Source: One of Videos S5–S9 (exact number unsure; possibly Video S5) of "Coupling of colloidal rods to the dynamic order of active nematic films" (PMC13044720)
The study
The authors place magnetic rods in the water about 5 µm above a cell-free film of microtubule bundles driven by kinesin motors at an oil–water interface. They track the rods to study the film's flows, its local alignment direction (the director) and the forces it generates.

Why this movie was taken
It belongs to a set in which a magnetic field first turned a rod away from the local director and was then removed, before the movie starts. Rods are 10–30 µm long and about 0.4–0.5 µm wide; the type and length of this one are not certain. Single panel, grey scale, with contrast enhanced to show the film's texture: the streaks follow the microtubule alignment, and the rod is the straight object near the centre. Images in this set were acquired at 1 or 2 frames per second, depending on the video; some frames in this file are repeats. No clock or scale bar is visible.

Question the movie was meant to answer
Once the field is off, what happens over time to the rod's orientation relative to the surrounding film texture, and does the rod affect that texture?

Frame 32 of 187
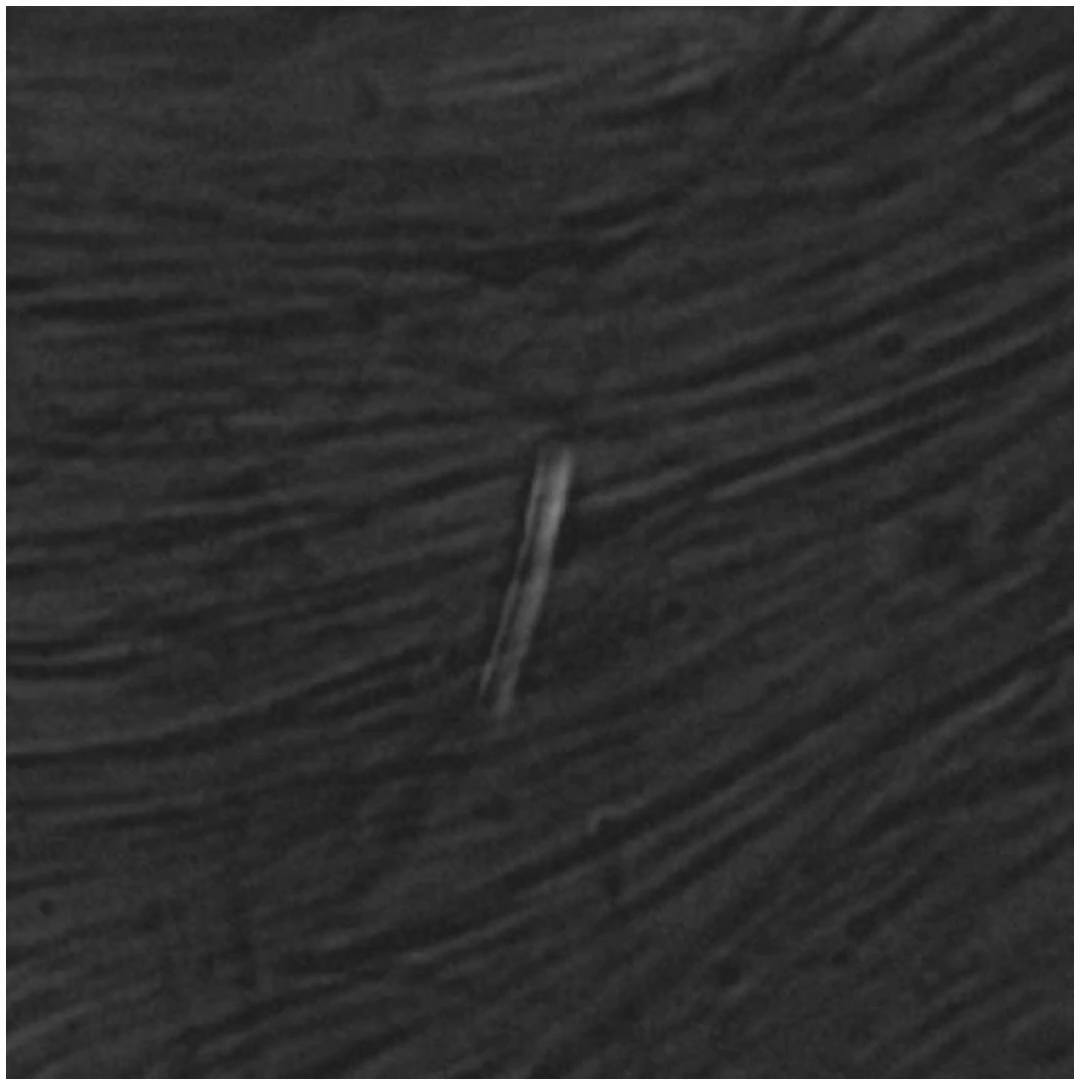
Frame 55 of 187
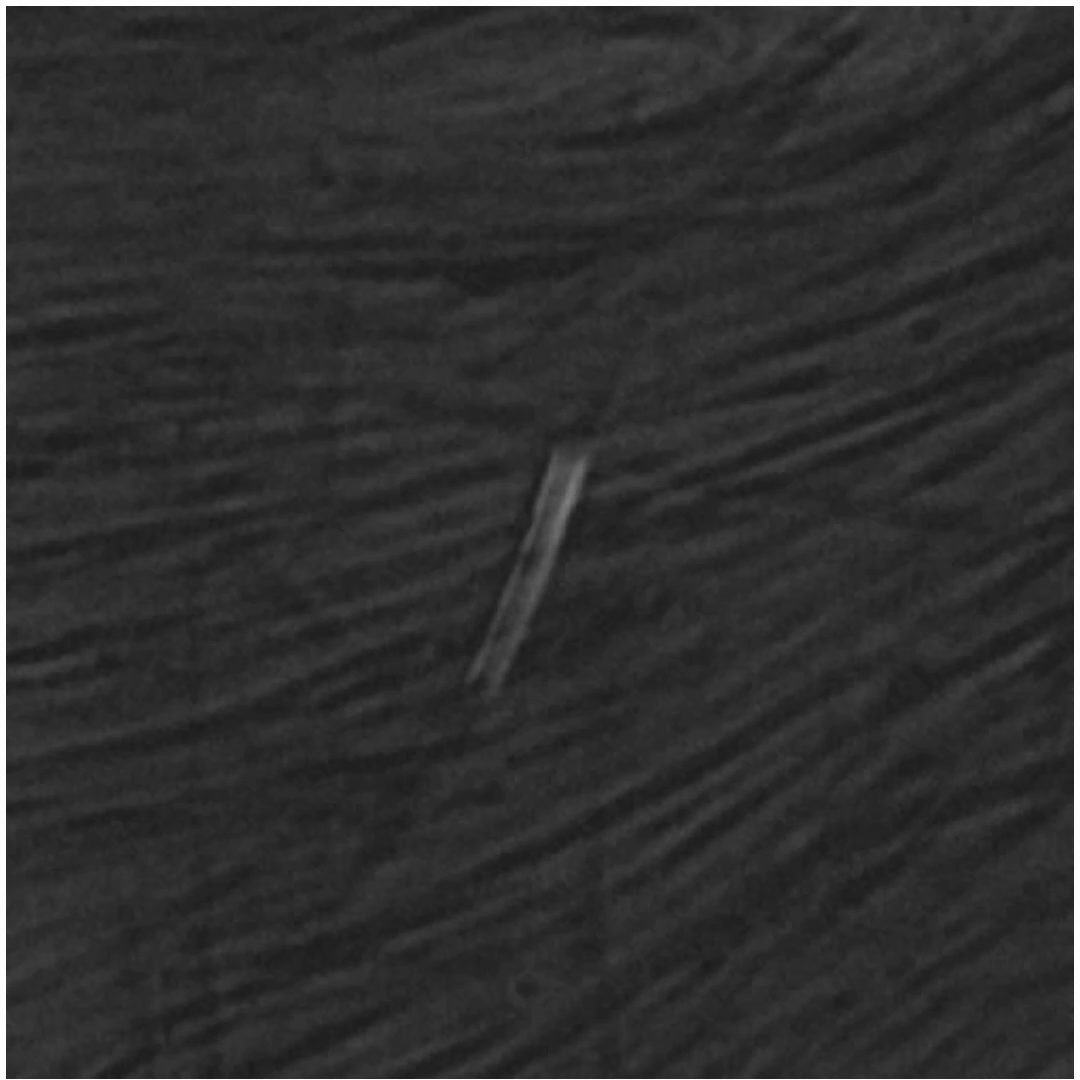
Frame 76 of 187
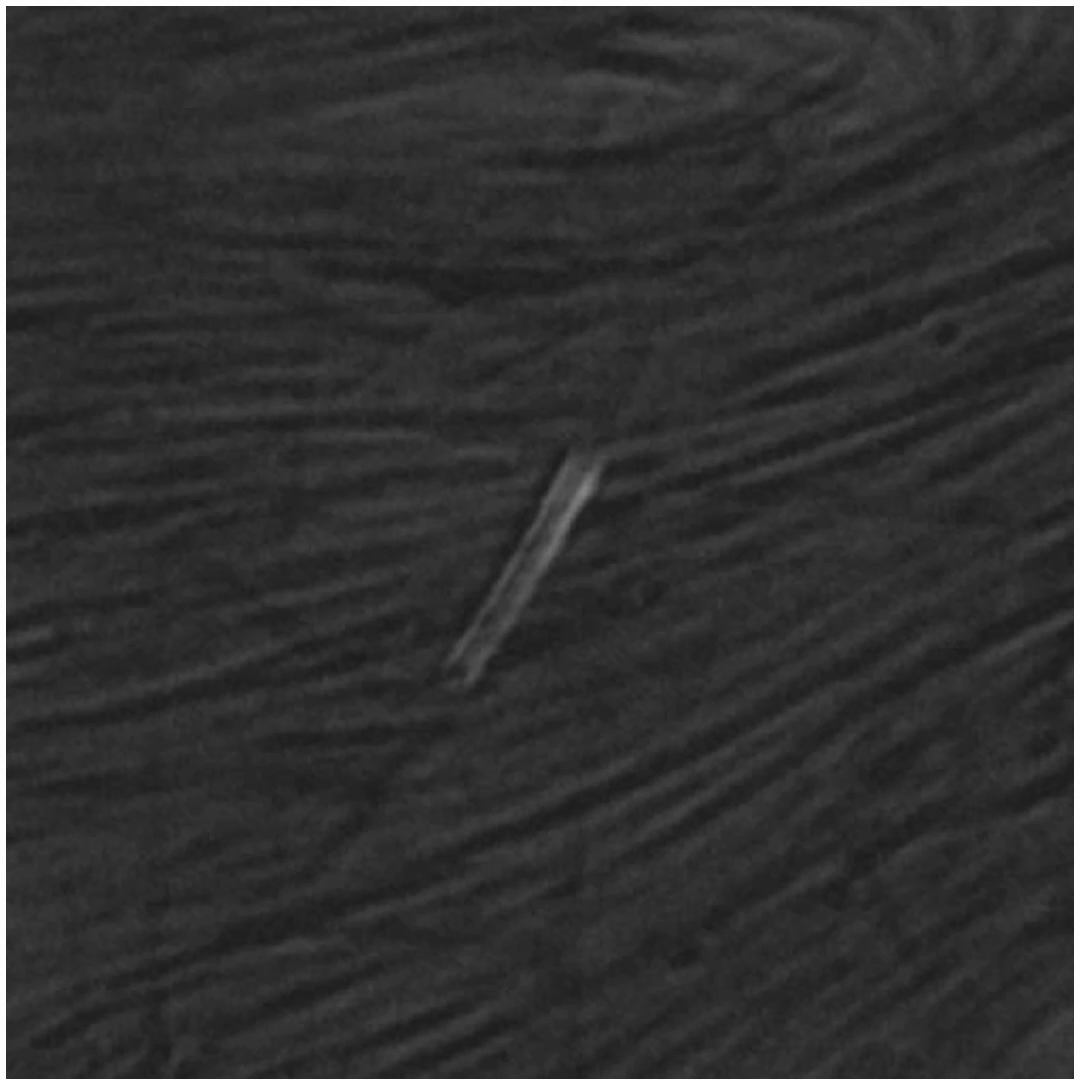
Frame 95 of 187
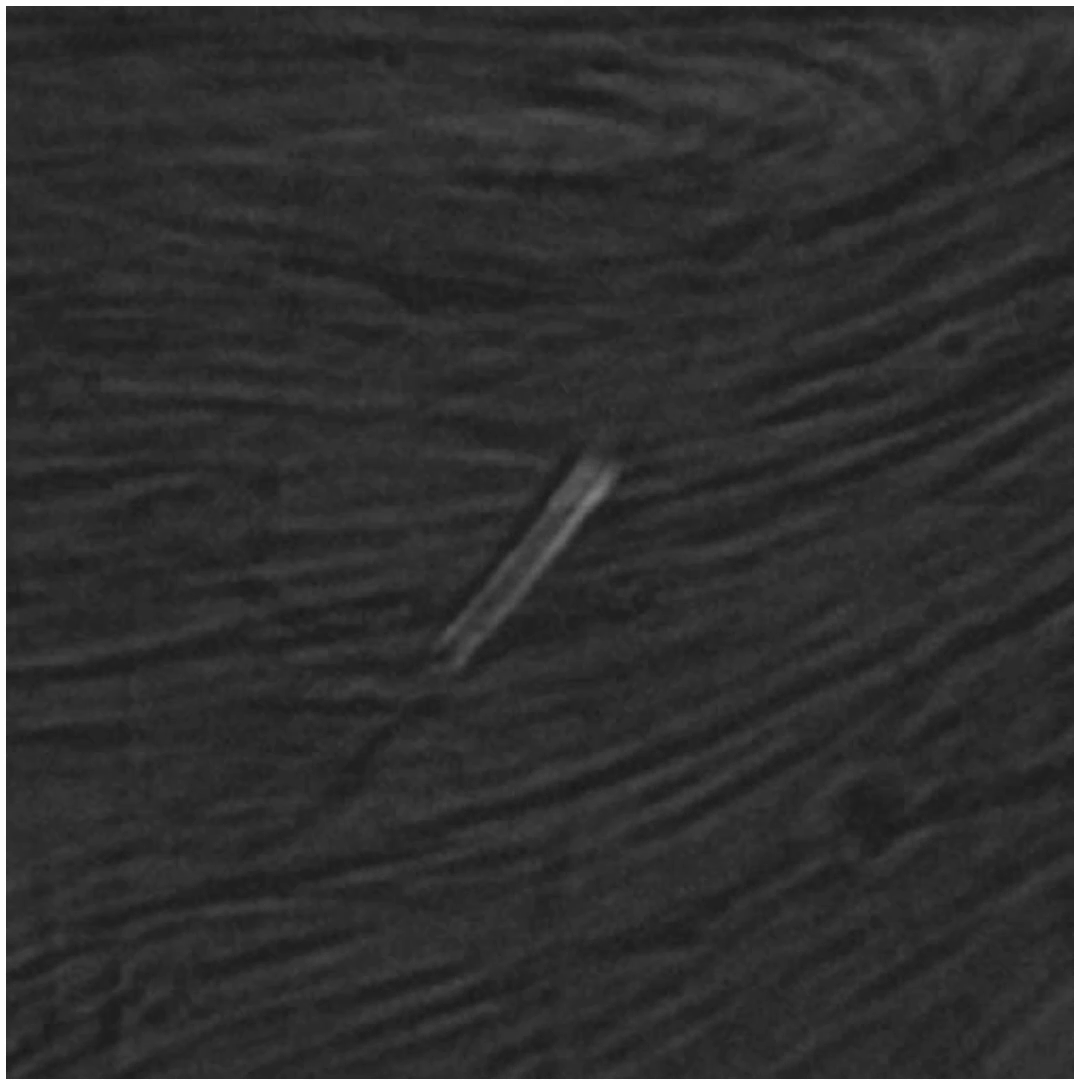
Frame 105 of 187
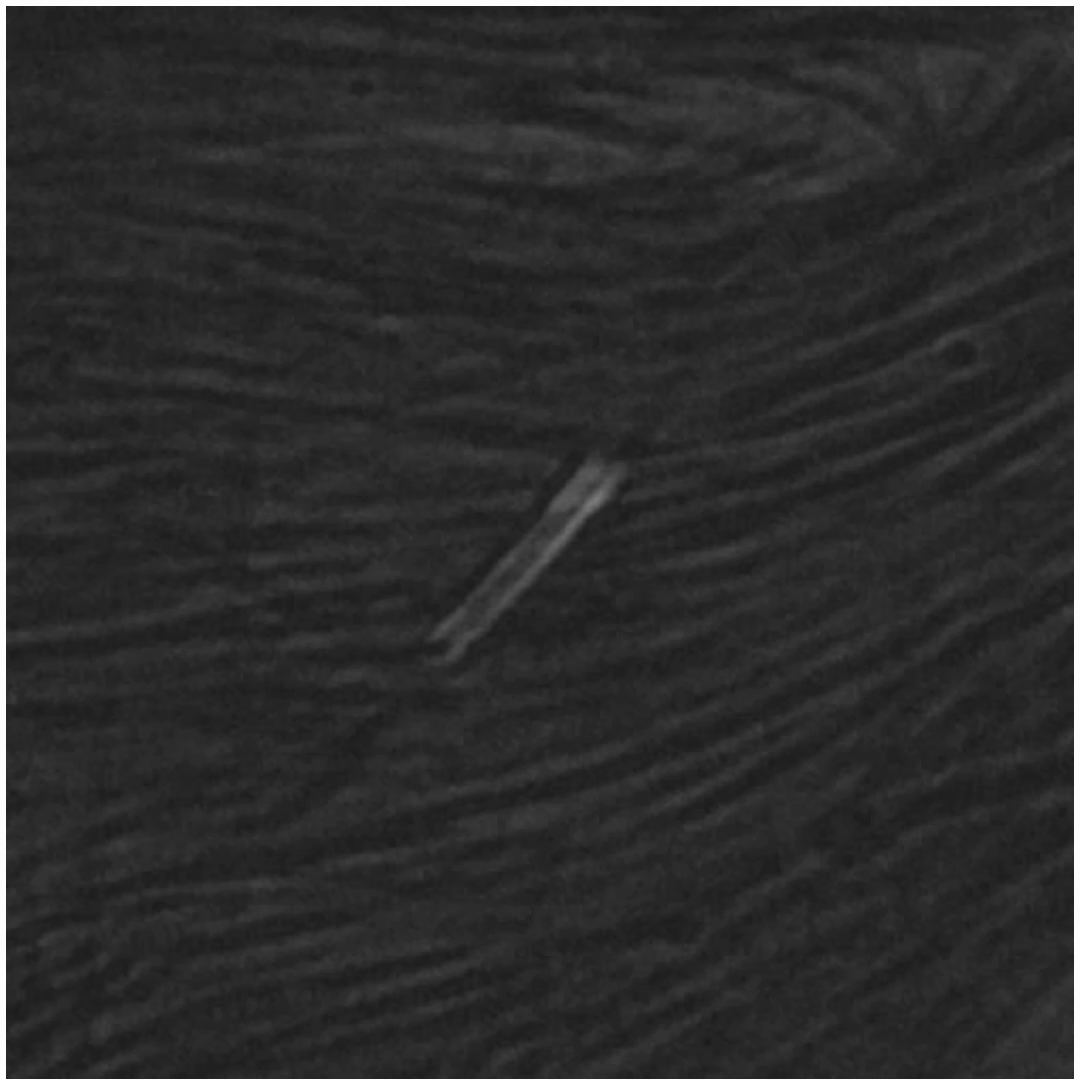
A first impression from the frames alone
The lower seam stays rooted at the moving tip but turns less than the rod, so the rod passes from steeper than the seam to shallower. Seen: a faint line leads away from the lower tip in many views (frames 53, 64, 90, 121, 138, 162) over a good part of a rod length. Its root stays near the tip as the tip swings. By eye its slope falls only modestly while the rod turns through some 50 degrees, and at the end the rod lies between seam and bundles. Inference: this resembles a bend wall pinned at the tip whose far part remembers an earlier angle, that is, film memory longer than the rod's relaxation. Such a lagging wall could oppose final alignment and help explain the stall. A bend carried by film that happened to move with the tip, or an optical shadow, would look similar.

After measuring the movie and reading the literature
Dark seam by rod tip drifts with film
In one movie, a faint dark line leading away from one end of a turning rod turns far less than the rod does, and its path is best matched by simply being carried along by the film, so there is no need for the rod to hold it or to have made it.

Three tests that would settle this are missing: film-only fluorescence, the height of each rod tip, and the seam's origin before frame 40. The claims below concern one seam in one movie.

After the field is off, the rod turns from about 83° to about 30° above horizontal. A faint dark line runs down and left from its lower end, clearest in averaged images between about frames 50 and 164. The first reader's geometry is right in outline: the line turns 5-10° while the rod turns about 40°, and their angles cross near frames 101-117. Earlier and later frames are unreliable; focus changes at frames 165-171. Generic line searches found it only moderately unusual, but followed as one long line it stays darker than 134 of 134 lines placed elsewhere.

Is it held by the rod or carried by the film? I mapped film motion, leaving out windows near the rod, and moved a hand-drawn line with that flow alone. It overlays the seam to frame 158. In direct comparison the film-carried line stays dark (-0.086), while lines that shift with the tip (-0.015), turn with the rod (-0.015) or stay fixed (+0.012) do not. The result depends somewhat on the starting line: with 60 jittered starts the film model wins in 75-88%, and it drifts up to 12 px late. Film and tip stay within 10 px over about 120 px of travel, so the root stays at the tip with no need of pinning. At the root itself pinning cannot be separated from carriage. The director step exceeds background at only 3 of 11 times. Opposition to alignment was not testable.

One residue remains. Here the lower tip slips 10 px over the film, the centre 91 and the upper tip 144 px, with the same sign at several lags, as if the rod pivoted on one end. That slip lies along the bundles, where motion is hardest to measure, and s008 shows no fixed tip, though a bright bundle bends at its rod's tip.

The paper says misaligned rods cause no measurable director distortion and do not touch the film. Its SI and Figs 5-8 show no seam. Bend instability is common in this material. That this line is such a bend, or a gap, is inference. I rate it as an ordinary film feature passing beside the rod.

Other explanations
1) Bend wall made by or pinned to the rod tip (about 12%). For: root near tip for about 100 frames; director step above background at 3 of 11 times; lower tip slips 10 px over the film while centre slips 91 and upper tip 144 px, same sign at lags 3-8 beside the rod. Against: whole line, not only root, follows film flow; lines that shift or turn with the rod fit worse; slip is along the bundles, the badly determined direction; no such pivot in s008.
2) Optical shadow or diffraction of the rod (about 5%). Against: not collinear with the rod, does not turn with it. Not fully excluded.
3) Filament hanging from the tip in the water (about 5%). No independent test.
4) Chance streak ends or background-subtraction residue (about 3%). Against: image-fixed line fits worst, 0 of 134 nulls as dark. For: moderate p values in generic searches.
Claim that the seam opposes final alignment: no torque test was possible.

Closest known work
PMC13044720 (opened, source): same rods and films; reports no director distortion; no seam.
PMC10165807 (passages opened): bend instability described as ubiquitous in extensile microtubule fluids, with bends relaxing only partly when activity is switched off; same material class and possible origin of a bend line; three-dimensional network, no rod. 
PMC11424714 (abstract only): theory of a disk rotating inside a weakly nematic film; passive and embedded.
Searches gave no tip-rooted line. What is left as new is small: one dark film line happening to pass by one rod tip and moving with the film.

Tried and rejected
Threshold rod tips failed for the dim lower end in early frames; replaced by upper tip, angle and smoothed length. Local-contrast line fit locked on film streaks at 32° and was discarded. PIV including the rod gave a 12-22 px tip-film gap; rod-masked PIV gave at most 10 px. Rod fits in s008 failed (a check returned nothing); endpoints read by eye were used, a few px error. Pivoting on one tip as a general rule rejected: in s008 the left end slips 0.32-0.43 L at f64-176 against 0.08-0.28 L for the centre, and over the whole movie no end is fixed. A null matched for starting darkness could not be made: no random line began as dark as the seam.

